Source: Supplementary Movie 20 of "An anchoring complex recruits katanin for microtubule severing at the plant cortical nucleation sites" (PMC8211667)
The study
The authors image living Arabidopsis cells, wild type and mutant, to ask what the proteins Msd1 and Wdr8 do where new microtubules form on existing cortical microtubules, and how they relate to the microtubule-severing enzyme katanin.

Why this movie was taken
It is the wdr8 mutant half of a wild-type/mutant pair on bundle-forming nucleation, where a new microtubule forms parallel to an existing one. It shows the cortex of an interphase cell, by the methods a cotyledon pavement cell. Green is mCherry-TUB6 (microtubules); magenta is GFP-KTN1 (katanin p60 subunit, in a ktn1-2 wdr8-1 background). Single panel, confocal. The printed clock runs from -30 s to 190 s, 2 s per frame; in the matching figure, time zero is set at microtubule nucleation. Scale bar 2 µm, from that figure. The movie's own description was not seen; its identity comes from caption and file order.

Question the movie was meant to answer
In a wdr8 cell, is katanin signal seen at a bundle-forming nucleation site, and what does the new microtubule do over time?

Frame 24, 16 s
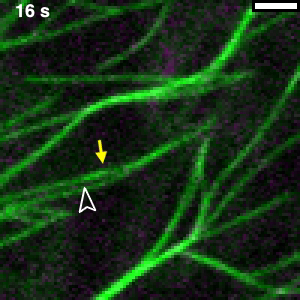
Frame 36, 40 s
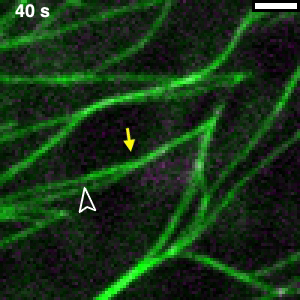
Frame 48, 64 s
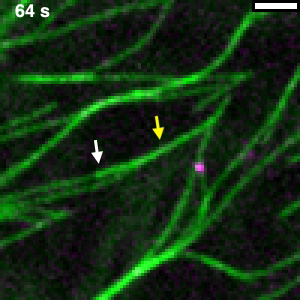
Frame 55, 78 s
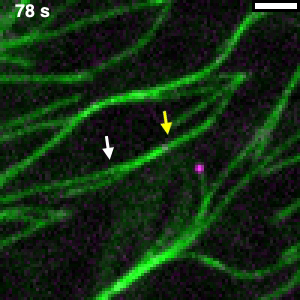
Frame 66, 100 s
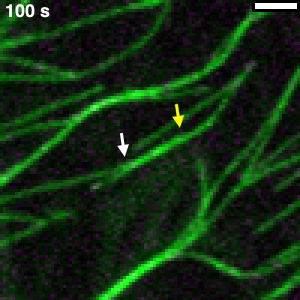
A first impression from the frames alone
Bright KTN1 punctum seems to outlast the microtubules beneath it and holds its place on the cortex. Seen: the KTN1 spot appears at the fork around 42-44 s and stays at one place while the filaments through it depolymerize. At 76-88 s it stands slightly beyond the visible tubulin tip, with little tubulin signal under it. It fades around 88-90 s, and by 94 s tubulin extends to about the same point. Established: katanin is normally thought of as a microtubule-bound severing complex. Inference: the punctum may be held by a cortical or membrane-bound nucleation complex, or by a short lattice seed too dim to see, which later supports regrowth. The notes read it as a tip-bound spot; the apparent separation from tubulin and the regrowth to its position are additional.

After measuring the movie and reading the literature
Bright katanin spot sits on a remaining microtubule
In one mutant plant cell, a bright stationary spot of the microtubule-cutting enzyme katanin outlasted most of the microtubules that met at its position, but measurement shows one surviving microtubule still reaching it, so it is not shown to be held by the cell cortex on its own.

What cannot be tested here comes first: with a compressed, time-averaged merge and no membrane or nucleation marker, I cannot test direct contact with the cortex, nor say whether katanin cut anything. All that follows is one event in one wdr8 cell.

The first reader saw a bright katanin spot at a fork and thought it outlasted its microtubules, standing on bare cortex until tubulin grew back. The spot is real: it brightens at 40-44 s, holds its place to about a pixel until 84 s and fades by 90 s, with almost no scene drift. It is printed, unmarked, in the KTN1-only panel of Fig. 3g at 52 s. Microtubules do vanish around it: the upper strand in two steps, far end first, then the left leg at about 72-76 s.

The gap is not there. The right leg survives, and in 7 of 7 frames between 76 and 88 s its fitted edge lies outside the spot. Tubulin under the spot is 51, against 62 on the leg and 21 beyond it. Simulated merges in which the filament stops short give only 27-37. The two estimates of the tip disagree, one placing it almost exactly at the spot and the other up to 0.3 µm beyond; neither places it short. The channels are offset by only 0.1-0.2 native pixel, though compression could hide some shift. A dim filament under saturated magenta and compression squares probably misled the eye.

Two measurements lean the other way. After the spot fades the tip is 0.1-0.2 µm further out and tubulin there brightens, so a short extension is possible. And a dim, static KTN1 punctum in wild-type Movie 27 has hardly any tubulin under it for about two minutes; it lies in a hazy corner where focus or autofluorescence could explain it.

The best account is katanin gathered at a junction, staying near the end of the one surviving microtubule while its neighbours shrank past. The mechanism is inferred. A cut at this site or a pause of the shrinking end is not excluded, but the left strand was not stopped.

The source paper is the nearest result: katanin gathers at crossovers in wdr8 as in wild type and sometimes remains for several seconds after severing (Fig. 6). What remains new is one stay of about 15-20 s after the last through-strand had gone. Five other movies gave no clear case of a spot left beyond its microtubule. Interest is low.

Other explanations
1. Katanin held by cortex or membrane without microtubules (first reader). For: fixed to about a pixel for 42 s; wild-type Movie 27 has static KTN1 puncta with little tubulin. Against: a microtubule reaches it at every time measured. About 5%; a cortical tether acting together with the microtubule is not testable here.
2. Dim seed that later supports regrowth. For: a 2-4 px outward shift and brighter tubulin after fading. Against: the lattice is visible throughout and no gap is regrown. About 5%.
3. Katanin severed the junction and stayed on the cut end. For: the paper says signal sometimes remains for several seconds after severing. Against: losses run far-first towards the spot and on into the left leg, as outside shrinkage would; no gap opening at the spot was resolved. Not excluded for the right-hand strand; about 25% as a variant of the best explanation.
4. Katanin as a pause or rescue site. For: the surviving end lies next to the spot. Against: the left strand was not stopped, and the right strand may always have ended there. About 10% as an addition.
5. The spot itself an artefact. Against: about 25 frames, and printed in the KTN1-only panel of Fig. 3g. About 1%. The apparent tubulin GAP, however, is mostly display: a dim filament under saturated magenta with compression squares.

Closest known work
PMC8211667 (source; opened): nearest. Same reporter and genotype; KTN1 at crossovers is Wdr8-independent and may stay several seconds after severing. Left as new: in 1 event it stayed about 15-20 s after the last through-strand had gone, on a remnant, with severing not shown.
PMC10095862 (opened in passages; review of katanin targeting): lattice deformation at crossovers may attract katanin; says that katanin nibbling without severing remains to be studied in plants. No lingering spot in the passages read.
PMC3521757 (opened in passages): in vitro, katanin dwells about 4-7 s on microtubules in ATP and diffuses; here a bright, fixed assembly lasts about 45 s, probably many molecules.
PMC6618852 (opened in passages): katanin promotes dimer loss from ends in vitro; a different observation.
PMC13229199 (search entry only, not opened): spastin damage sites promote rescue.

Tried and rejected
A first simulation used too bright a filament and noise; it was repeated matched to the real leg, which narrowed 'tip 0.24-0.34 um outside' to 'about 0.05-0.3 um'. Regrowth across a gap: rejected, although a 2-4 px outward change is present. Cortical hold-off in Movies 14, 15, 19, 27, 28: no clear case. Contrary candidate in wild-type Movie 27 at (32,98), about 124 s in frames 60-122: KTN1 82 against 26 around, tubulin 20.5 against 17.9. It is dim, there from frame 1, among other puncta in a hazy corner where microtubules fade, so focus or autofluorescence could explain it; not excluded as real. Strand counting by integrated intensity: too noisy to say which strand ended at the apex.

